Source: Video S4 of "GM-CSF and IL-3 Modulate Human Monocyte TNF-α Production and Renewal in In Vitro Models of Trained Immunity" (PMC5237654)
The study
The authors expose human CD14+ blood monocytes from healthy donors to a first (priming) stimulus, GM-CSF, IL-3, M-CSF or LPS, and test how this affects the cells later, in short- and long-term culture models of trained immunity.

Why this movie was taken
It is one of four matching time-lapse movies, one per priming stimulus; this one should be LPS. In the long-term model, cells are primed for 16-18 h, washed and rested in complete medium until day 7. A representative single field is shown, in digital phase contrast (greyscale, no fluorescent marker; cells appear bright on a dark background). 20× objective, 37°C, 5% CO2, one image every 60 min from day 1 to day 7. No clock or scale bar is printed; many frames in the file are repeats, so the time per file frame is uncertain, as is whether the wash falls within the film.

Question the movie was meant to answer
What happens to the number, shape and coverage of the monocytes over the days of culture after this priming stimulus?

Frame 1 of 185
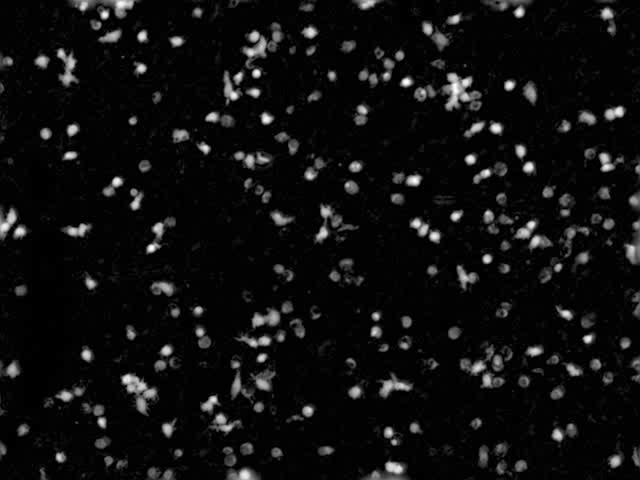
These are human CD14+ blood monocytes, short-lived cells that do not normally divide and that, outside the blood, either die by apoptosis or survive by adhering and differentiating into macrophages. Which way they go depends on the signals they receive. M-CSF, GM-CSF and IL-3 act through growth-factor receptors that sustain survival and differentiation. LPS, probably the stimulus here, is passed by CD14 to TLR4–MD-2, and in other work it drives NF-κB, cytokine release and some protection from apoptosis, partly through the cells' own secreted factors. The experiment asks what a brief priming pulse leaves behind: whether monocytes persist, enlarge and spread over the following days of rest.

At about day 1 the population is still monocyte-like. Most cells are small, round and separate, covering little of the surface. Their brightness follows optical thickness, so the brightest are probably compact and rounded. A minority have begun to polarise, with elongated bodies or short processes, and some sit in tight clusters, consistent with activation-induced adhesion, although uneven seeding could also group them. Dim, grainy or ring-like cells lie among them; these may be thinly spread, or dying and losing dry mass. A single frame cannot separate those fates, so their persistence is what to follow.

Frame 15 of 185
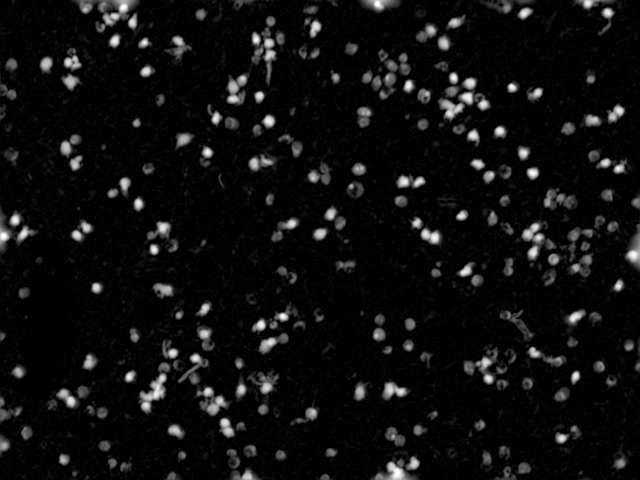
The monocytes are loosening their early contacts and rounding up rather than spreading, so the population isn't yet taking on a macrophage shape. The tight, star-shaped cluster in the upper right has separated into mostly discrete round cells, and many of the short-process, polarised cells elsewhere are now compact and bright. These bright cells shift position and regroup, which suggests live cells remodelling actin and adhesions, although medium flow could move loosely attached ones.

The dim cells behave differently. Most hold their positions and stay small, and one near the centre has gone from evenly grey to ring-like. This makes thin, active spreading less likely and loss of dry mass, probably during death, more likely for many of them. There is no obvious drop in cell number, so dead cells may simply remain attached.

A few slender, dim, curved forms have appeared, one persisting in the lower right. They may be stretched, thin cells, or remnants left by cells.

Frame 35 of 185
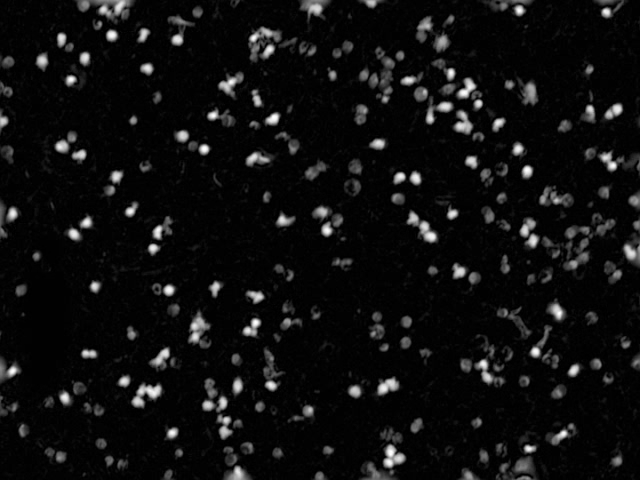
The culture is sorting into a restless, apparently viable group and a stationary, probably dying group, with no clear overall loss of cells. The bright monocytes keep crawling, elongating, rounding and swapping partners, so the rounding I described earlier was probably one phase of this motility rather than a lasting change. Their reversals between neighbouring time points fit actin-driven crawling with short-lived adhesions better than flow, which should push loose cells the same way.

The dim cells hold position while bright ones move among them. The bright cell just above the central ring-like cell stays round and bright in place for most of the interval, then loses about half its brightness between one image and the next and is left as a grainy disc. An abrupt loss of dry mass at an unchanged site fits membrane rupture in a dying cell better than slow thinning.

One slender rod stayed attached to a bright cell, swung with it, then disappeared. It may be a retracting process or a remnant being dragged or engulfed. Near the upper right, compact cells gave way to a broad, ragged cell that has persisted, possibly early macrophage-like spreading, though coverage remains low.

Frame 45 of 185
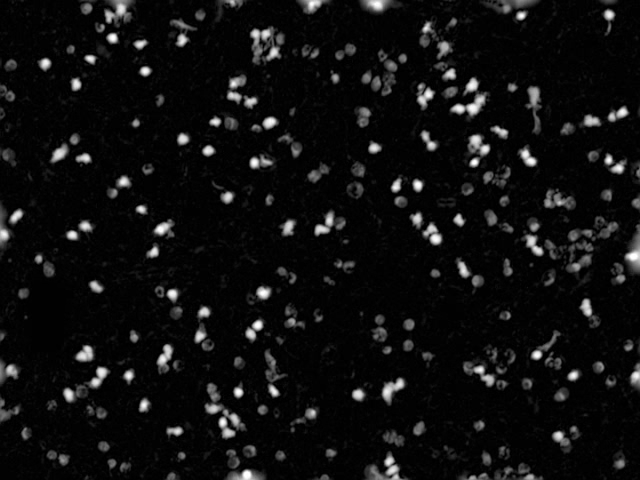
The viable monocytes are still polarising and retracting, without settling into a spread macrophage form. The broad, ragged cell near the upper right narrows and extends a long process, first sideways toward a small dim neighbour and then in a quite different direction, away from it. My suggestion of early spreading now looks wrong; this is more likely a motile cell repeatedly remodelling actin and releasing adhesions. A cell toward the left side similarly stretches and then shortens, and the ragged group left of centre breaks up.

Some slender forms may be cell remnants that live cells handle. A bright monocyte has reached a previously isolated curved strand, though touching it does not show uptake. At lower right, one rod changes shape and vanishes while its dim neighbour stays; another remains attached to a bright cell.

Bright cells also gather among dim cells in the upper cluster, perhaps probing dying neighbours, but without clear clearance. Many dim cells, including the central ring-like one, persist. Overall number and coverage change little, so fading and loss from the surface remain separate steps.

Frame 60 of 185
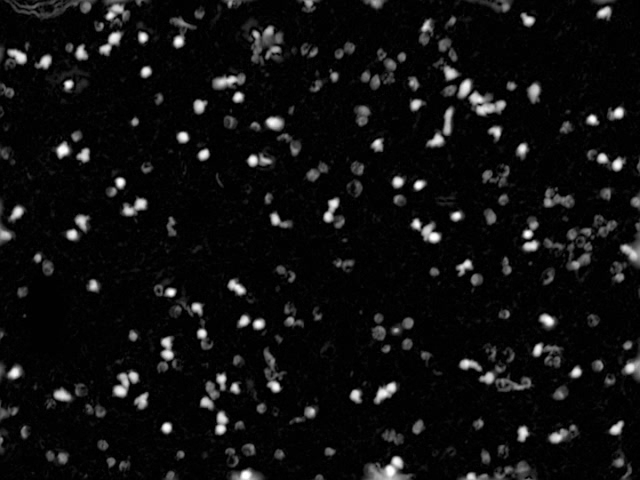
The viable monocytes remain motile, cycling between stretched and compact forms without committing to macrophage-like spreading. The long-process cell near the upper right has shortened into a smooth, compact body, supporting actin-driven protrusion followed by release of adhesion. Nearby, bright cells form a loose chain that then rearranges, and one is now strongly elongated. Faint sheets appear briefly beside a few compact cells; they could be thin lamellae, but out-of-focus cells would give a similar haze.

Contact with a remnant need not lead to its uptake: the bright cell that had reached the isolated curved strand has left, and the strand remains. One stationary dim cell right of centre did disappear early in the interval, by detachment or engulfment, which the images cannot separate. Most other dim cells persist, including the dense patch at right, so clearance is probably slow. Overall number and coverage look much the same, showing no net expansion or abrupt collapse.

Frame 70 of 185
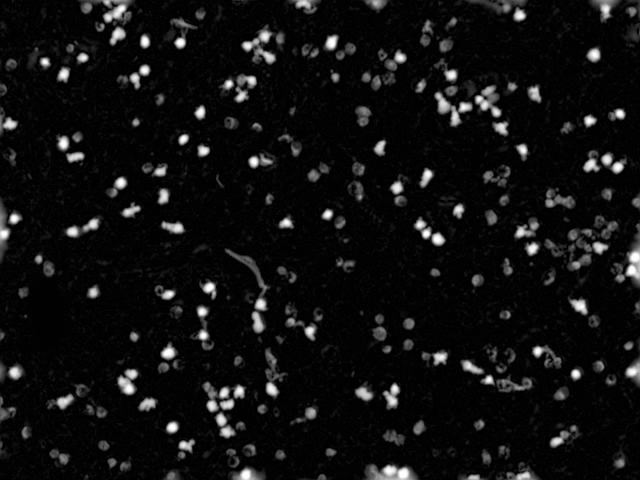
The viable monocytes still cycle through protrusion and retraction, with no lasting macrophage-like spreading. Right of centre, one bright cell, or two joined end to end, stretched into a long bent form, but compact cells now occupy the same spot. This suggests a process was extended and withdrawn between one image and the next, though a rod briefly held by a cell would look similar. The loose chain near the upper right has gathered into a knobbly cluster, and the elongated cell beside it is gone, so contacts form as readily as they break.

A much longer, dim strand appeared in the lower centre, then moved several cell lengths to lie against two bright cells. A loose fibre or large remnant, drifting or dragged, fits better than a cell process.

Bright cells also meet dim ones: one has entered the dense patch at right, and another has stretched right across a two-lobed dim remnant left of centre that was intact until now, where overlap and engulfment look alike. Most dim cells remain in place, so clearance still appears slow and coverage low.

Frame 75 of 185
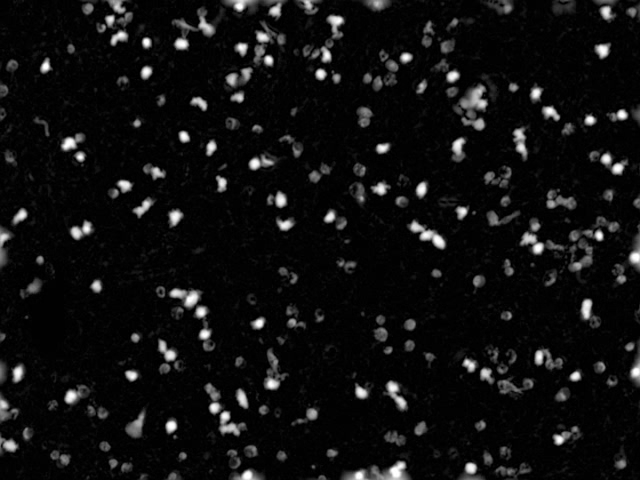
Some of the viable monocytes now bind each other more tightly. In the upper right, the knobbly cluster has drawn into a compact, hazy clump with blurred cell borders, as if cells have piled up out of the focal plane. In other work, β2 integrins such as LFA-1, binding ICAMs, hold leukocytes of one kind together (PMC10886500), which could act here, but fusion cannot be inferred. Elsewhere contacts loosen, as in the lower-centre group, so aggregation is local.

A broad, grey, tapered body has appeared at lower left, near where a compact bright cell had been. That cell may have flattened and polarised, becoming thinner and so dimmer, but a drifting remnant is also possible after the earlier false sign of spreading.

The long dim strand has left its two bright cells, supporting a loose object rather than a cell process. A bright cell now lies over the site of the isolated curved strand, with a short dim strip beside it that may be part of the strand, so uptake, masking or displacement are all possible. The two-lobed remnant left of centre is also still under or beside a bright cell. Most other dim cells remain fixed, and coverage is still low.

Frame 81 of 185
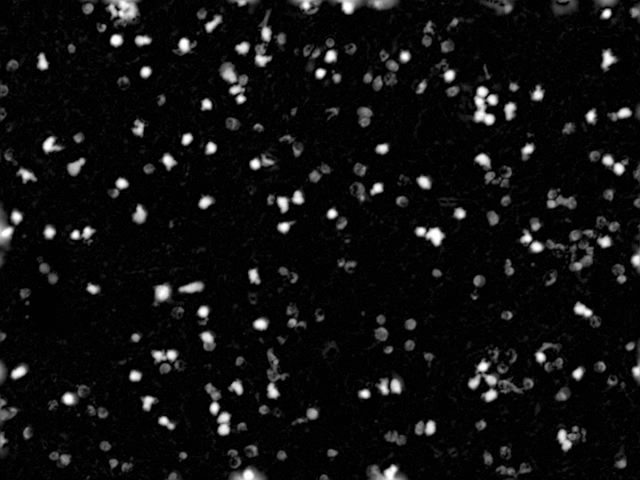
The viable monocytes are making reversible contacts rather than building a stable aggregate, and two remnants have gone after being covered by live cells. The hazy upper-right clump has opened into about half a dozen compact, separate cells, so the tighter binding I described last time was temporary and there is no sign of fusion. A new knobbly clump has formed at the upper-left edge, and more bright cells have gathered beside the dim group at lower right.

The bright cell over the isolated curved strand has moved off, and the strand, which had stayed in place for many images, is gone. Left of centre, the cell on the two-lobed remnant has also left, and only a tiny fragment remains. Uptake is more plausible here than in earlier contacts, because most of the material disappeared just where a cell had covered it; dragging it away would look the same.

A broad, angular cell now occupies the exact site of a ring-like cell, and a ragged one covers a small dim cell; overlap hides the outcome of both. The tapered grey body at lower left has gone, so it was not lasting spreading. Most dim cells remain fixed, and coverage is still low.

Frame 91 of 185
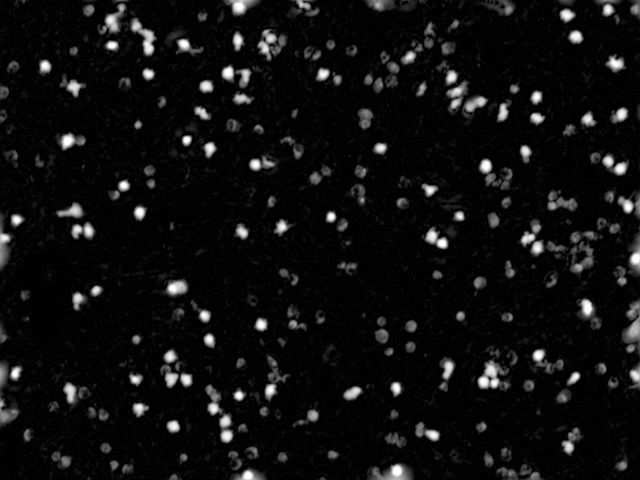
The live monocytes keep crawling and handling remnants, and some remnants now disappear after contact, while others plainly don't. On the left, the ragged cell has moved off and the small dim cell beneath it has reappeared, so that was overlap, not engulfment. The broad angular cell has shifted off its site and no ring-like cell is evident there, which leaves uptake or dislodgement possible. At lower right, an arc-shaped remnant and a longer curved one have vanished from places where bright cells gathered. Phagocytosis is plausible, but they could have been dragged away. A smooth dim pair near the left side shifted and then vanished with no bright cell seen over it, favouring detachment.

Contacts remain temporary: the upper-right group strung into a chain and shifted, and the upper-left clump loosened. One left-hand cell stretched and then rounded again; a neighbour now extends a long process. Macrophage-like spreading is still absent, most dim cells persist, and bright-cell number looks similar.

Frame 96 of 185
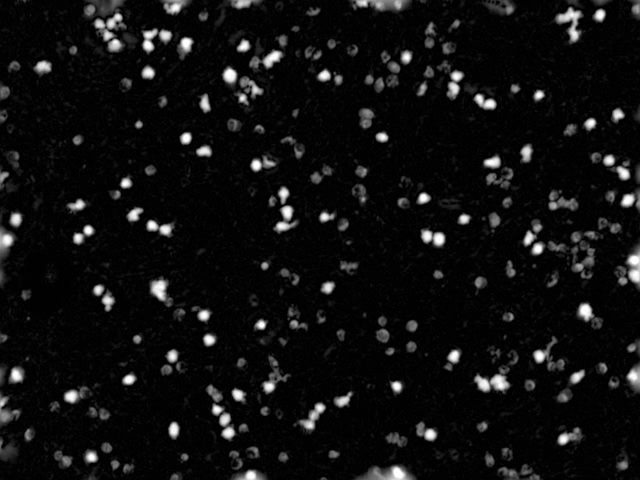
The live monocytes remain motile and only briefly adherent, while the dead-looking population is being redistributed as well as slowly lost. On the left, a bright cell has left its dim neighbour behind intact, another contact that did not end in uptake. Farther right, the lower of two dim cells has vanished, as has an isolated one right of centre. Neither had a bright cell over it at the start or end, but a passing phagocyte could have been missed. Two small dim cells now lie near the centre where none were evident before. They could be dislodged and resettled remnants or newly faded cells, so a disappearance is not proof of engulfment.

The left-hand cell has largely withdrawn its long process, again favouring reversible actin protrusion. The upper-right chain has opened into pairs, while new short chains form centrally, one covering a dim cell in the lower centre whose fate is hidden. There is still no lasting spreading or clear change in bright-cell number or coverage.

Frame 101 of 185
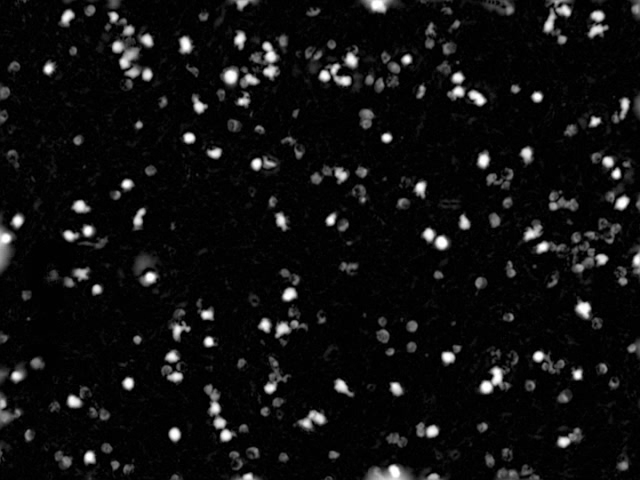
The live monocytes are still regrouping through reversible contacts, now gathering mainly along the upper part of the field. Bright cells have moved in beside dim ones above centre, making a loose ragged group with faint haze around it. The central chain has meanwhile broken up, leaving one bright cell there and a dim cell intact beside it. Chemoattraction, perhaps by signals from dying cells, could produce these gatherings, but so could chance encounters between crawling cells.

On the left, a compact clump has been replaced by a bright cell beside a broad, soft haze. A thin lamella is possible, but a loosely attached cell above the focal plane fits the blurred edge better. A tapered grey body has also appeared beneath two nearby bright cells; earlier ones did not last.

A small dim cell left of centre has vanished while its two neighbours stay. A bright cell now lies close by, so uptake and dislodgement both remain possible. Most other dim cells persist, with no clear change in bright-cell number or coverage.

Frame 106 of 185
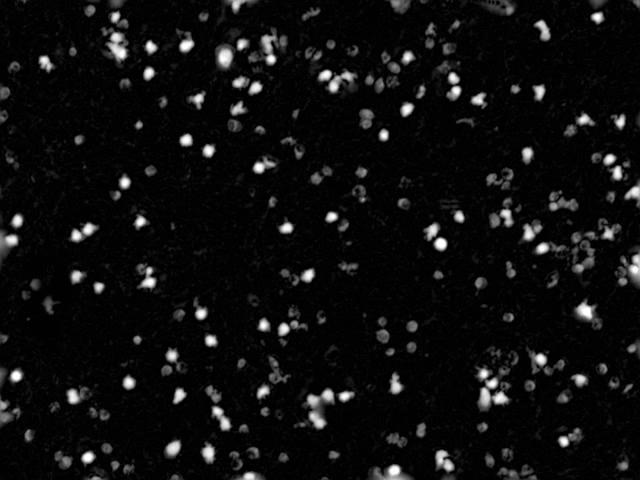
The live monocytes keep exchanging partners, and this interval separates contact from clearance. Two bright cells have left dim neighbours behind apparently intact, one left of centre and one in the lower left, so those were probes or chance encounters. Right of centre, a bright cell and its small dim partner have both gone from their site. The partner could have been engulfed and carried off, dragged or dislodged.

The broad haze on the left has vanished, exposing a dim cell beside the bright one; this supports a loosely attached, out-of-focus cell rather than a lamella. The tapered grey body nearby has gone too, again arguing against lasting spreading.

The gathering along the upper part was not sustained: the upper-left group has partly dispersed and the upper-right corner has fewer bright cells, perhaps because some crawled out of view. New groups form in the lower centre and lower right, probably through renewed short-lived adhesion. Most dim cells remain fixed, and coverage is still low.

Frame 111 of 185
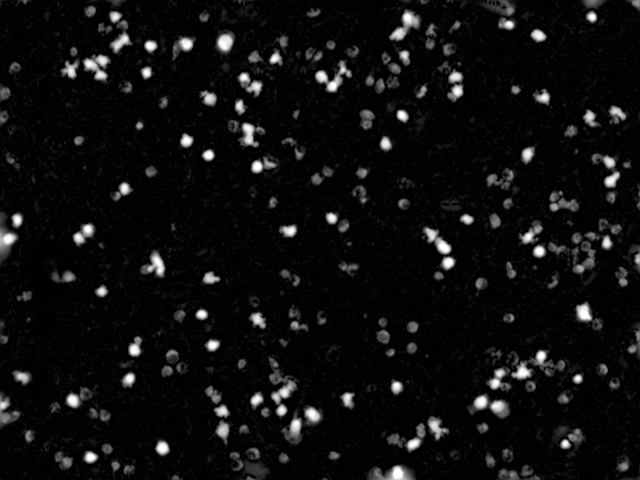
The live monocytes again break contacts and form new ones, and several leave dim neighbours behind. Near the centre, a bright cell has left its dim pair intact; right of centre, another has done the same. The hazy lower-centre clump has opened into separate, mostly compact cells, while a three-cell chain forms right of centre and bright cells move farther into the lower-right dim group.

Above and left of centre, a grey disc has become a paler, hollow ring as bright cells settle beside it. Continued leakage from a dying cell fits best; nibbling by its neighbours is possible but unproven. In the lower left, a grainy disc now occupies a bright cell's position. That cell may have faded, or crawled to a nearby dim cell and exposed a corpse beneath it. The curved remnant near the upper right has vanished, by drift or uptake.

A flat grey body at the lower edge could be a thin cell, but similar forms did not last. Coverage and bright-cell number show no clear net change.

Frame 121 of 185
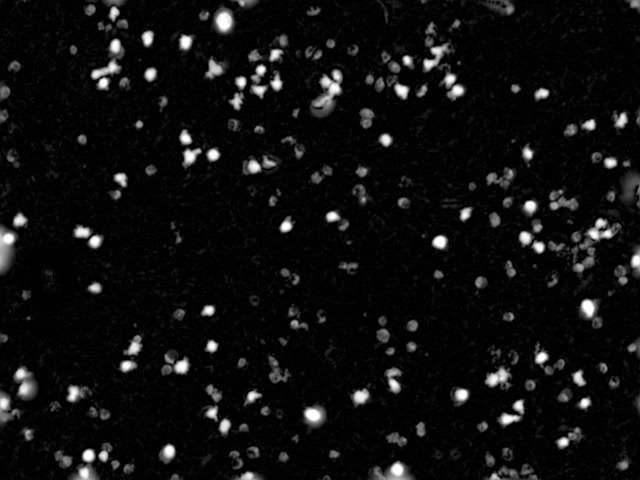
The live monocytes mostly part from their dim neighbours without clearing them. The bright cells beside the hollow ring above and left of centre have crawled away, leaving the ring and a small dim cell beside it still present, so that contact did not end in whole-cell uptake. The crowded lower-centre group and the three-cell chain right of centre have also broken up, again exposing persistent dim cells. Short-lived adhesion and continued crawling explain this best.

Loss can happen another way: the dim pair on the left shifted, blurred and nearly vanished with no bright cell seen over it, favouring detachment. Meanwhile, bright cells have moved onto a dim disc in the lower centre and another at lower left; engulfment or overlap is possible.

The flat grey body at the lower edge did not persist. A new broad grey body beside the upper-centre cluster could be a thin lamella or a loosely attached, out-of-focus cell. There is no clear net change in bright-cell number or coverage.

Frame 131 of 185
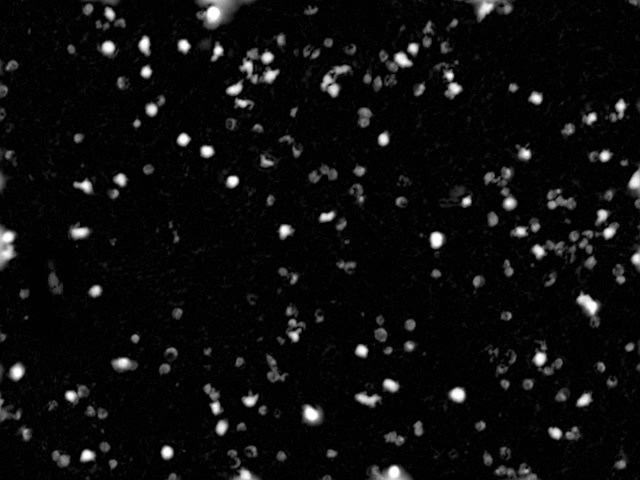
The motile monocytes thin out in this interval. About 61 bright cells were changing place at its start and about 45 are now, and the loss shows most in the lower half, where several survivors are rounder. The number of stationary bodies rises only slightly, so few of the missing cells seem to have died and stayed attached. Detachment or migration out of view fits better, with death before release possible.

Most contacts with dead-looking neighbours still end without uptake. Above and left of centre, a bright cell that had stood beside a curved, dim remnant left it in place. In the lower-right group two bright cells moved away from grainy remnants that remain. At lower left, departing cells left an adjacent dim pair intact, but the fainter third body beside that pair is gone after a bright cell sat on it, so engulfment or dislodgement is possible there.

The upper group briefly drew into a crowded row before loosening again, probably through short-lived adhesion. The broad grey body beside the upper-centre cluster disappeared, which argues against a stable spread lamella. A new grey, tapered form at left may be a thin cell or a resettled remnant. Coverage is at its lowest so far, near a tenth of the surface.

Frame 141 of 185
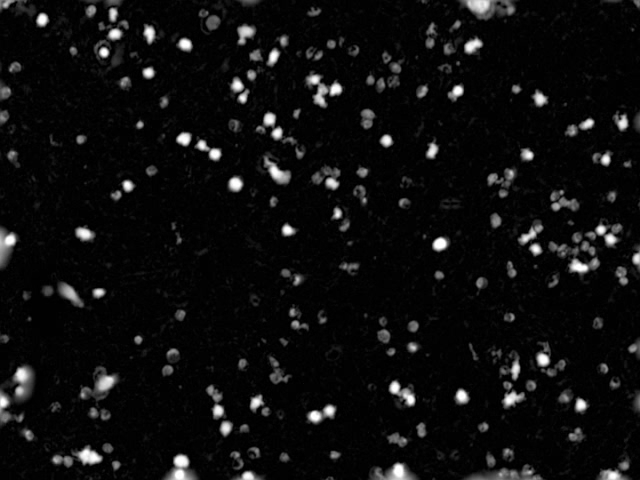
The live monocytes keep crawling and leaving most dead-looking neighbours behind, so clearance remains slow. On the right, a bright cell moved off and exposed an intact dim disc. Another in the lower right left a small dim group in place. Nearby, bright cells reached the ragged remnants, one partly covering them, but whole-cell uptake cannot be inferred from the overlap.

Cell shape is less settled in a few places. The tapered form at left brightened and still holds an elongated shape, making a thick, polarised cell more plausible than a thin remnant. At lower left, a large bright cell has put out a thin, uneven margin on one side, the best candidate so far for a true lamella. In the upper left, concentric rings formed around a compact bright cell and persisted; because they are smooth and circular, an out-of-focus halo is more likely there. A hazy body on the right gave way to compact cells, again offering no evidence of lasting spreading.

The thinning of the motile population has held rather than reversed: about 46 bright cells change place now, much as before, though they are spread differently across the field. Those that remain have larger outlines than the first crawling cells, so survival and growth look limited to a shrinking subset. Coverage stays low.

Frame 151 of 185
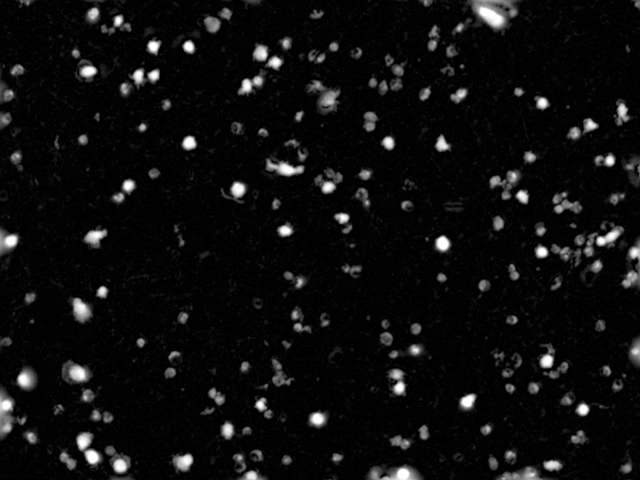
The live monocytes are still remodelling shape and moving between remnants, with a few signs, but no proof, of broader spreading. The tapered left-hand cell shortened into a thick, compact body, supporting a live cell that withdrew its elongated shape. A dim disc that lay beside it is no longer evident, so uptake, masking or dislodgement are all possible.

The ring around the upper-left cell shifted with it, so it belongs to that cell: a thin margin, an optical halo or a carried remnant. At lower left, the large cell with an uneven margin still has a rim, just above a dim ring-like body that is still visible, and a similar rim surrounds a neighbour.

Above and left of centre, a bright body left the hooked remnant intact, then a cell stretched along it, probably through renewed actin-driven adhesion. A thin curved strand appeared beside an otherwise stationary round cell. In the lower right, bright cells again departed from persistent dim ones.

Fewer cells are now crawling: about 36 bright ones change place, against about 46 at the start of the interval, while the stationary bodies stay about as numerous. Detachment, exit from view and arrest at one site could each contribute. Coverage stays low.

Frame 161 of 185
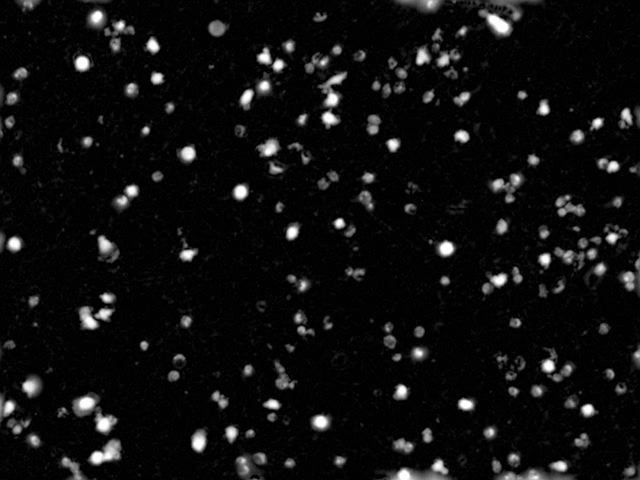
Live monocytes are handling dead-looking material more closely, though most remnants survive it and uptake remains unproven. At lower left, the large rimmed cell stretched over the dim ring-like body beneath it, then shortened on that site, leaving no separate dim body. This fits early engulfment, but masking is equally possible. Another bright, ragged cell has moved onto the dim pair beside it, hiding their fate.

Above and left of centre, a large bright cell covered much of the hooked remnant and then withdrew, leaving its hook unchanged. This contact therefore brought neither uptake nor visible nibbling. The curved strand beside a round cell vanished early; withdrawal, uptake or drift could explain it. Near the centre, a bright cell departed and left at least two dim neighbours.

The upper-left cell kept its partial ring for a while but is now compact and almost bare, arguing against stable spreading. The hazy upper-centre body likewise gave way to compact cells, while other cells cluster at left. Coverage stays low. The crawling cells are no more numerous than before, and stationary bodies have begun to brighten, so brightness is becoming a poorer guide to which cells are alive.

